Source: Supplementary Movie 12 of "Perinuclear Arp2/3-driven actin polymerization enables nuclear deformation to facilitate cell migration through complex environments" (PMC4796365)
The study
The authors film immature mouse bone-marrow-derived dendritic cells crawling through microfabricated channels with constrictions of set width, and test what cytoskeletal parts and the nucleus do during passage.

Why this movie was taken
To compare the nucleus with another stiff object inside the cell. Cells from LifeAct-GFP mice took up 3 µm polystyrene beads before loading. Green is LifeAct-GFP (F-actin), red is Hoechst (DNA, nucleus); the bright spots in phase contrast are internalized beads. The caption gives constrictions 20 µm long and 2.5, 3 or 3.5 µm wide. The movie joins several clips. The opening clip, labelled W = 3 µm, shows one channel with two constrictions as four strips: phase contrast, colour merge, Hoechst, LifeAct-GFP. The last clip, labelled W = 4 µm (a width not in the caption), stacks six channels, with the phase and colour merge on the left and LifeAct-GFP alone on the right. Clock in hours:minutes, not continuous across clips; frame interval not stated. Scale bar 20 µm.

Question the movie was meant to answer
How are the beads, the nucleus and F-actin arranged over time as bead-carrying cells meet constrictions of different widths?

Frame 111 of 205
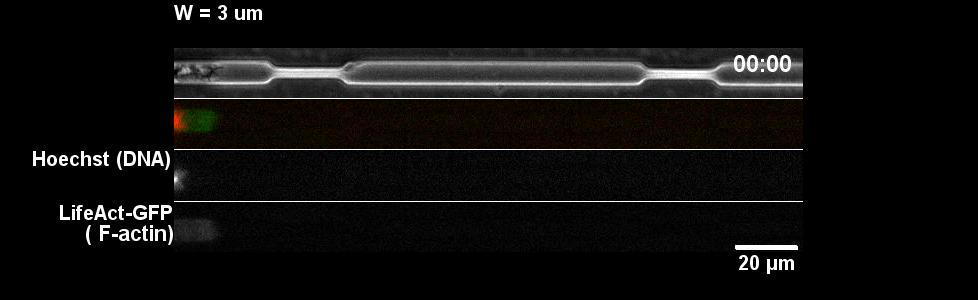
An immature dendritic cell is crawling along a confining channel toward a 3 µm gap, before anything has squeezed it. These cells patrol tissue using contractile actomyosin and branched actin, with little need for strong adhesion. Their cytoplasm deforms readily, while the nucleus, stiffened by lamina and chromatin, usually limits passage through a pore. Work on these cells indicates that Arp2/3-nucleated actin gathers around the nucleus in tight gaps and helps deform it. An ingested 3 µm polystyrene bead is a useful comparison: it is stiff and does not deform, but lacks a nuclear envelope and its cytoskeletal links. The test is whether F-actin gathers at any stiff obstacle or specifically around the nucleus, and which body goes through first.

At 00:00 the cell is only partly in view, its leading edge still roughly 15 µm short of the first constriction. LifeAct-GFP fills the front as a weak, fairly even signal with no distinct focus, while the Hoechst-labelled nucleus lies behind it, cut off by the edge of the field. The cell body looks granular in phase contrast, but I cannot identify a bead with confidence, so the bead–nucleus order remains open. Both constrictions are empty, giving a baseline for actin before confinement tightens.

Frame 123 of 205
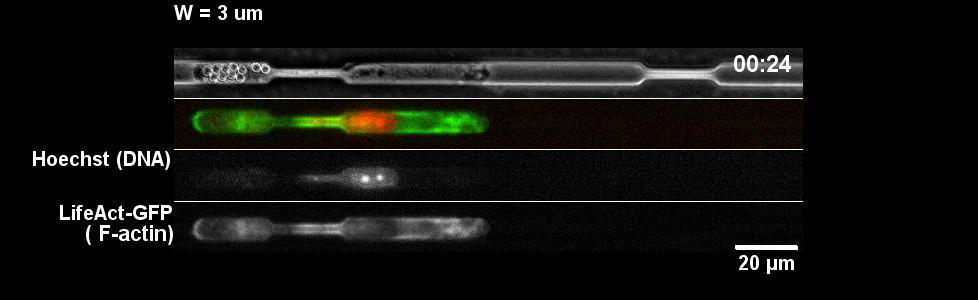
The cell has driven its nucleus through the gap, failed to bring its bead cargo after it, and has pulled back. At 00:04 the nucleus is caught mid-passage, its bulk already out and a thin tail still inside; by 00:06 it is clear, while about a dozen beads have gathered behind the entrance, where they stay. This settles the order left open earlier: nucleus first, beads at the rear.

At 00:04 LifeAct-GFP peaks at the trailing tip of the nuclear tail and is several times weaker along the leading part of the squeezed nucleus. That bright band then remains at the gap's mouth until about 00:20, after the nucleus has left, so it is not purely perinuclear. It probably reflects a contractile rear cortex squeezing against rigid, gap-sized beads, although actin recruitment to the obstacle itself is possible.

The front advanced almost to the second constriction by 00:14, then collapsed, leaving thin retraction strands at 00:20 as F-actin concentrated there and faded at the bead end. By 00:24 the nucleus had slid back about 25 µm and its tail had re-entered the gap, where LifeAct-GFP now lines it. F-actin can thus coincide with a squeezed nucleus as well. Tethering by the trapped rear probably prompted this pullback, but spontaneous reversal is possible.

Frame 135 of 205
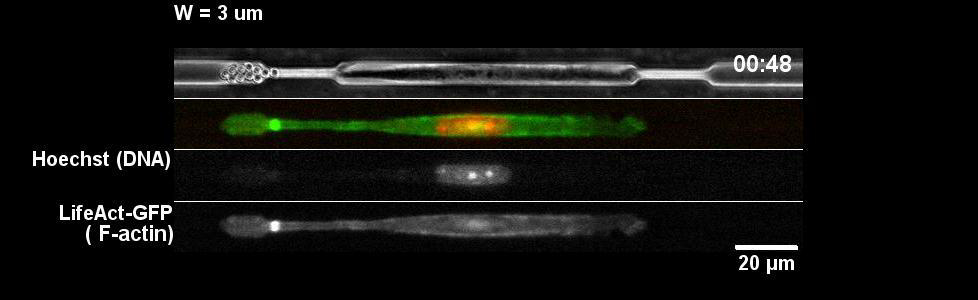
The cell has abandoned its reversal and is pulling toward the second gap again, with the beads acting as an anchor. From 00:24 to 00:36 it stalled, its nuclear tail still in the first gap while front F-actin rearranged around a dark, vacuole-like space, possibly a macropinosome. The earlier reversal was therefore a transient pullback, not a lasting polarity switch.

By 00:40 the front had shot forward nearly 40 µm and the front actin had dimmed. The nucleus followed more slowly, pulling its tail free and moving about 30 µm by 00:48. The body tapers away from the walls and the gap-spanning neck has thinned, suggesting tension between front and trapped rear.

The rear advanced several micrometres, packing the beads against the entrance. At 00:48 a LifeAct-GFP focus coincides with the lead bead in the mouth. Actin may thus gather at a non-nuclear obstacle, though a contractile neck could look the same; the other beads stay dim, arguing against bead fluorescence.

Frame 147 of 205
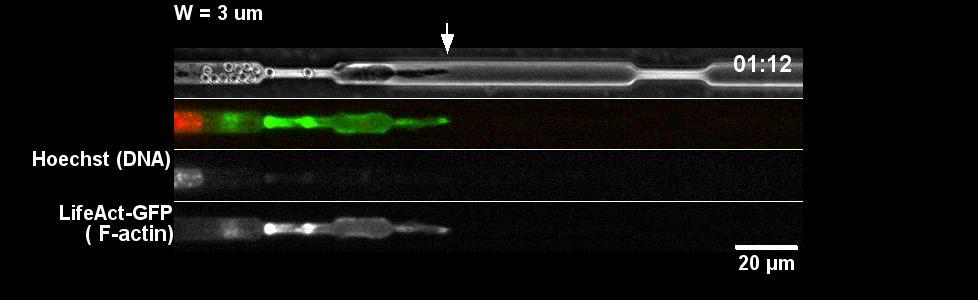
The cell pays for its escape by tearing in two: its nucleus squeezes through the second gap while its bead-laden rear stays trapped. The nucleus enters at 00:56, spans the gap as a dumbbell at 01:00 and is clear by 01:04. LifeAct-GFP brightens along the trailing half of the nuclear neck from 00:58 to 01:02, then sits as a focus just behind the nucleus at 01:04, echoing the first gap, where it peaked at the nuclear tail. This fits perinuclear actin concentrated at the rear, though a contracting cortical ring could look alike.

In the first gap, the lead bead carries an intense actin focus until 00:58, loses it by 01:00 and regains one by 01:06 while hardly moving, so actin comes and goes around a bead still in the gap. By 01:00 most beads no longer lie within detectable LifeAct-GFP signal, so the rear has probably emptied or been shed; only two beads occupy the gap. The stretched tether then breaks within the second gap by 01:08, presumably because front traction exceeded its strength. Its anucleate remnant recoils about 65 µm by 01:12 and thickens, consistent with released tension and cortical contraction.

The nucleus appearing behind the beads from 01:06 belongs to another cell, not a reversal. That cell may add actin around the beads and help disperse them.

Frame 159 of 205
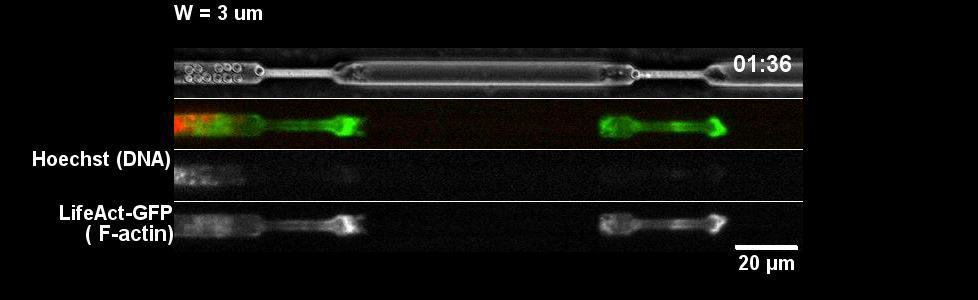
The torn-off fragment can still crawl without a nucleus, so neither pushing out a front nor entering a gap depends on one. It pulls its rear out of the first gap between 01:16 and 01:20, then covers roughly 60 µm in four minutes, its front already in the second gap. By 01:28 it is a long, thin thread beyond that gap, but a bead it carries lodges at the entrance. The fragment nearly leaves this bead behind: by 01:34 its detectable rear lies inside the gap, about 9 µm past the bead, yet by 01:36 it has spread back over the bead and thickened on both sides. A strand too thin to see probably kept the bead as an anchor, repeating the parent cell's stall. No actin focus holds at this bead from 01:28 to 01:34.

At 01:16 an intense LifeAct-GFP focus coincides with a bead at the fragment's rear in the first gap. That shows F-actin can concentrate without a nucleus, though bead recruitment and rear contraction remain indistinguishable.

The second cell surrounds the abandoned beads and extends through the first gap, but its nucleus never enters. By 01:36 its front has retracted to an actin-rich tip while its nucleus and most beads shift backward together, suggesting it now holds or has engulfed them.

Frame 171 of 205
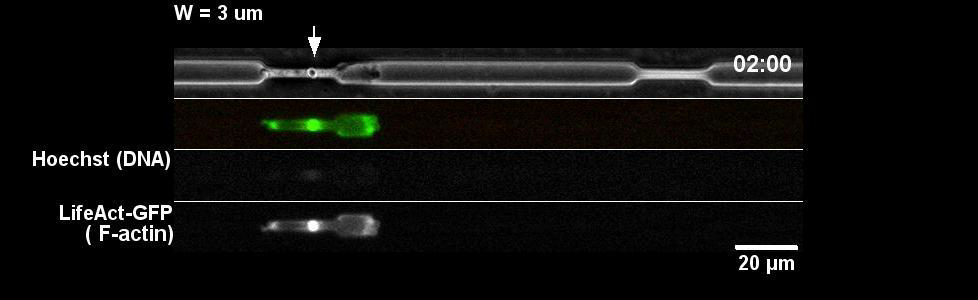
The nucleus-free fragment now shows F-actin gathering tightly at a bead in the gap, so such a focus needs no nucleus, but squeezing alone may not be enough to make one. The fragment backs out of the second gap, and by 01:44 its bead has travelled about 100 µm with it to lodge inside the first gap. The bead then barely moves, while the fragment withdraws from the near side and spreads beyond the gap by 01:56, a new reversal around a fixed anchor.

LifeAct-GFP at this bead brightens briefly at 01:38, just outside the second gap, then stays close to the level of the surrounding fragment through the wide channel and until 01:50, although the bead has by then sat in the first gap for six minutes. It more than doubles by 01:52 and persists as an intense focus to 02:00. That delay argues against bead fluorescence, and also against wall contact as an immediate trigger; the rise coincides with the fragment pushing a new front past the bead. A focus mid-fragment, separate from both ends, is hard to explain as rear contraction. Actin may assemble where the cortex strains against the wedged bead, though local compaction is possible. The faint Hoechst spot there is probably bleed-through or bead signal.

The second cell leaves with its beads by 01:44, supporting the idea that it took them up.

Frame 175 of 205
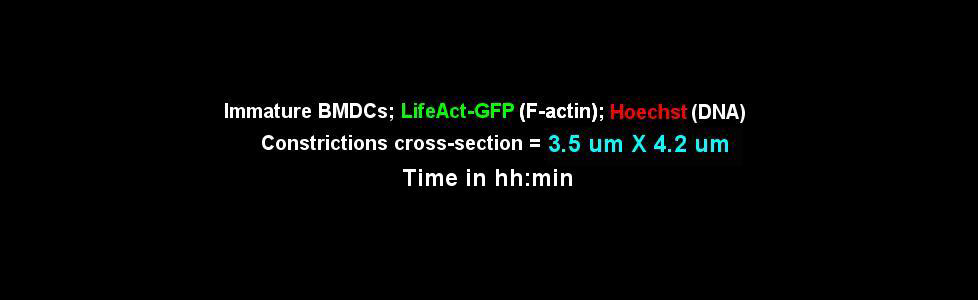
The nucleus-free fragment stays pinned by its bead in the first gap, but the actin around that bead is rearranging. From 02:00 to 02:06 the bead does not move and the part beyond the gap advances only a few micrometres at most, while the tail behind the bead dims.

The compact LifeAct-GFP focus spreads by 02:04 into a band reaching from the bead toward the gap's far exit. This actin is therefore not simply a shell on the bead. It may be assembling in the squeezed cytoplasm, or cortical flow may be piling it against the anchor. Bead contact alone explains it poorly, although confinement still appears to matter. The clip ends without the bead clearing the gap.

The next gaps are listed as 3.5 × 4.2 µm, so a single 3 µm bead should fit without wedging, whereas a larger nucleus would still have to deform.

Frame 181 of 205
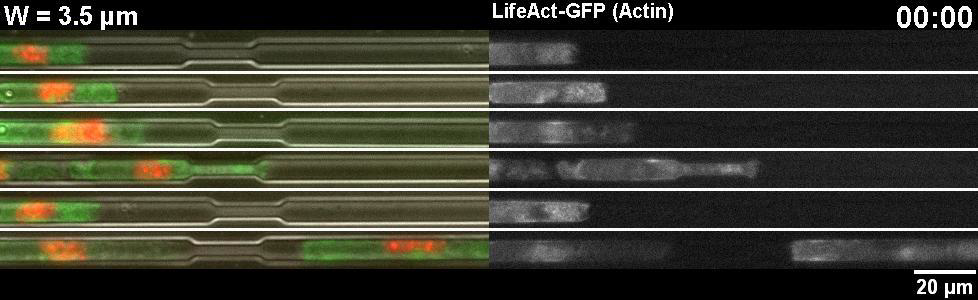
Several new cells approach 3.5 µm gaps, most with the nucleus ahead of the cargo. In two cells a bead is in view well behind the nucleus, about 16 µm in the clearer case, so the nucleus should again meet the gap first; any beads further back are still outside the field. I cannot identify beads in the others.

In four channels the leading cell is still short of its gap. Three carry LifeAct-GFP throughout the front, while the third channel's cell has more around and behind its nucleus and only a faint front. In other work on dendritic cells, Arp2/3 actin slows motility by limiting the actin available for a fast, formin-driven mode that uses a pool at the rear (PMC9581539), so these cells may be in different migratory states.

The fourth channel's leading cell has threaded its front through the gap and flared at the exit while its nucleus waits just outside. Cytoplasm thus enters before the nucleus; an actin streak beside that nucleus could be cortical or perinuclear. In the last channel, one cell lies beyond the gap with an elongated nucleus, but its passage, direction and speed cannot be judged from this starting point.

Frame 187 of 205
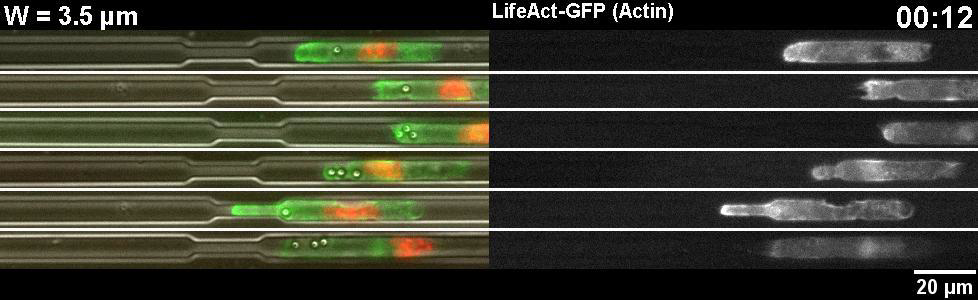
The 3.5 µm gap lets the whole cell through: nucleus first, then beads, with none of the anchoring or tearing seen at 3 µm. A bead-carrying cell in each of six channels, including those where I could not identify cargo, brings nucleus and beads past its gap by 00:12. Five have left entirely; the fifth still pulls its rear free. Nuclei stretch into rods for roughly 2–4 min, then shorten again. The rigid beads cannot stretch, so clusters of three fall into single file behind them, as in the third channel at 00:08.

LifeAct-GFP forms a bright band in the gap as most nuclei cross, but sometimes remains after the nucleus has exited, as in the first and last channels at 00:08. Actin may thus line the squeezed cortex as well as the nucleus. It gives no comparably strong focus at passing beads, suggesting that wedging, rather than bead presence, mattered at 3 µm. Several rears also brighten into cups, probably contractile cortex helping bring up the cargo.

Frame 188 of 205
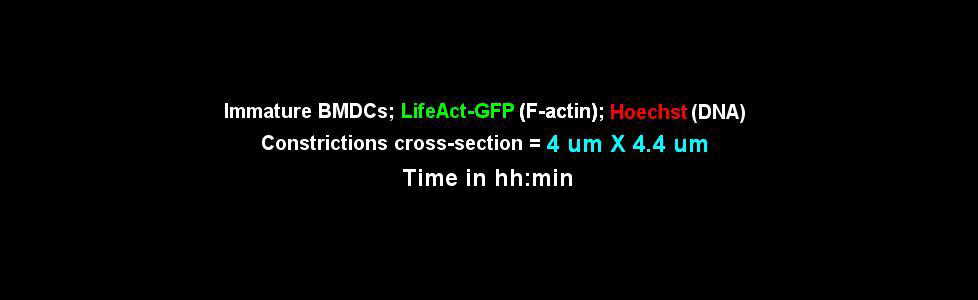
No cells are in view, so nothing new happens here. The 3.5 µm clip ended with the fifth cell's rear still inside the gap, and the next cells will meet constrictions of 4 × 4.4 µm.

That opening has about 20% more cross-section than the last one (17.6 against 14.7 µm²) and leaves roughly 1 µm of slack around a 3 µm bead. The nuclei just seen are about 6 µm across in the wide channel, so they should still have to deform, though less. If squeezing drives F-actin accumulation, LifeAct-GFP should brighten less as nuclei cross and stay weak at beads.

I should qualify my earlier contrast between widths: the cell that tore at 3 µm carried about a dozen beads, against one to three here, so cargo load may have contributed to its anchoring. The fragment pinned at 3 µm by a single bead still favours wedging.

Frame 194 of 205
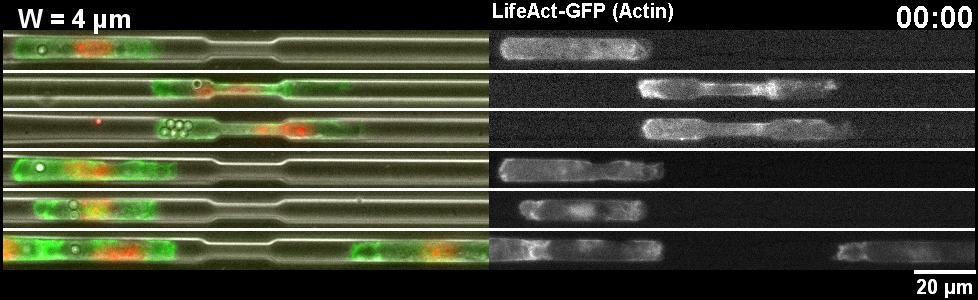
At 4 µm the cells again carry the nucleus ahead of the beads, and two are caught mid-passage. In the second channel the nucleus straddles the entrance, its leading part drawn thin, with one bead beside its wider rear. In the third, most of the nucleus has cleared the gap while about seven beads still wait outside, a useful test of whether cargo load alone can anchor a cell. The nucleus still deforms at this width, as expected.

My prediction of weak actin looks doubtful: in the second cell LifeAct-GFP lines the squeezed neck and peaks near the exit, just ahead of the nucleus, suggesting cortical or front actin rather than only a perinuclear shell. The fifth cell, still short of its gap, already concentrates F-actin at its nucleus, not at the two beads abutting it. That is probably a central actin pool, so gap entry is not required. Passage times cannot be judged from this starting point.

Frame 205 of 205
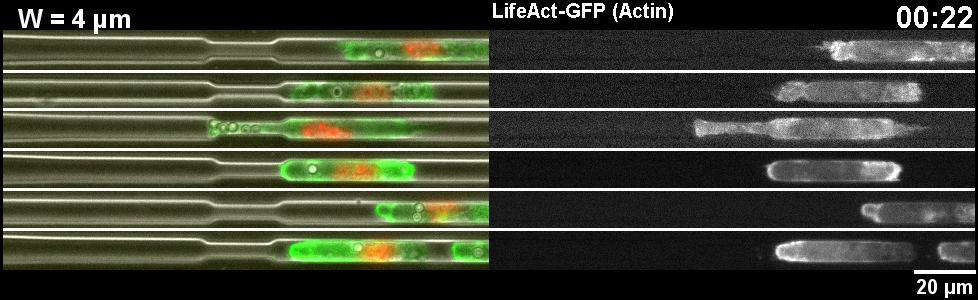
The 4 µm gap lets every cell's nucleus and lightly loaded cargo through, but a heavy bead load still acts as an anchor. In the third cell the nucleus ran almost 50 µm ahead by 00:08, then slid back about 40 µm toward the gap, while the bead cluster was drawn slowly toward single file. At 00:22 its rear is still inside. These beads can fit singly, so jamming of the cluster probably holds the rear. This strengthens my caution that cargo load, not only wedging of single beads, contributed to the 3 µm tearing.

In the second cell the nucleus stayed thinned in the gap until 00:14 with its bead at the mouth, probably competing for the same opening. Once the nucleus moved on, the bead followed.

LifeAct-GFP rises along the first cell's nuclear neck at 00:08–00:10, locally to about twice its level in the cell body, then weakens there as the bead passes, favouring a nuclear association. In the second cell, however, a bright band still fills the neck at 00:18, behind the emerged nucleus and ahead of the bead, so cortex probably contributes. The fourth and sixth channels' nuclei pass with most of the neck no brighter than the body, so strong accumulation is not universal. The fourth cell's nucleus crosses in about four minutes against about ten for the first, so slow passage may favour accumulation here. The last three channels hold a still image once their cells are through, so their later behaviour is unknown.

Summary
Dendritic cells pull themselves through gaps by advancing an actin-rich front, then bringing a deformable nucleus and finally rigid beads behind it. In the enlarged 3 µm channel, one cell's nucleus cleared the first gap by 00:06, but about a dozen beads stayed behind. The cell pulled back by 00:24, surged forward again by 00:40, then squeezed its nucleus through the second gap (00:56–01:04). Its tether snapped by 01:08, presumably under tension. The nucleus-free remnant recoiled, crawled and reversed, until a bead pinned it in the first gap from 01:44 to the clip's end at 02:06. A second cell left with abandoned beads by 01:44.

At 3.5 µm, six cells brought nucleus and one to three beads past the gap by 00:12, though one still trailed its rear. At 4 µm, every nucleus had passed by 00:22, yet the cell carrying about seven beads still had its rear and beads inside. Both rigidity and load therefore probably hinder cargo.

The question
The movie answers much of it. The file also opens with clips not covered by the notes. At 2.5 µm (frames 7–37) all six nuclei got through but no bead did; three cells reversed, nucleus included, and one left two bare beads. In two 3 µm sets (44–98) most beads eventually passed, some after tens of minutes, and two cells abandoned some. The nucleus led the beads in nearly every passage. F-actin often brightened along squeezed nuclei, strongest toward their rear in the enlarged channel (113, 141–143), but not in every cell (at 4 µm), and it sometimes outlasted the nucleus. In 3 µm gaps, beads also gathered strong LifeAct-GFP (73–95, 85–87, 135, 150, 171), so accumulation is not strictly nuclear. Bare beads lacked such a focus (89–98), which argues against bead fluorescence. The focus comes and goes, can lag lodging by minutes and spreads beyond the bead (174); passing beads at 3.5–4 µm gathered none comparable. In a companion movie of the study, 3 µm beads in 3 µm gaps show it while neighbouring 2 µm beads do not, supporting wedging. LifeAct-GFP cannot separate new assembly from compaction or contraction.

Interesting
First, the nucleus-free fragment crawled about 60 µm in four minutes, entered a gap and reversed direction. Polarity and gap entry may need only cytoplasm and cortex. I am confident it lacked a detectable nucleus, but this is one fragment; other work reports that a nucleus may be dispensable for polarity and 1D or 2D migration (PMC7500557). Enucleated cells could be compared with intact ones, with and without Arp2/3 or myosin inhibitors.

Second, abandoned beads moved off with a second cell, suggesting cargo can pass between dendritic cells. Engulfment is likely but not proven; the cell might only have dragged them. Membrane dye and confocal imaging would distinguish these.

Third, cells with trapped beads ran forward and then slid back (3 µm, 00:14–00:24; 4 µm, 00:08–00:22; three cells at 2.5 µm, one of them with a single visible bead). Antigen cargo might limit passage through tissue pores and trigger reversals. Confidence is moderate, because cells without beads are not shown for comparison. Bead number could be varied at fixed width, and soft particles used as a control.

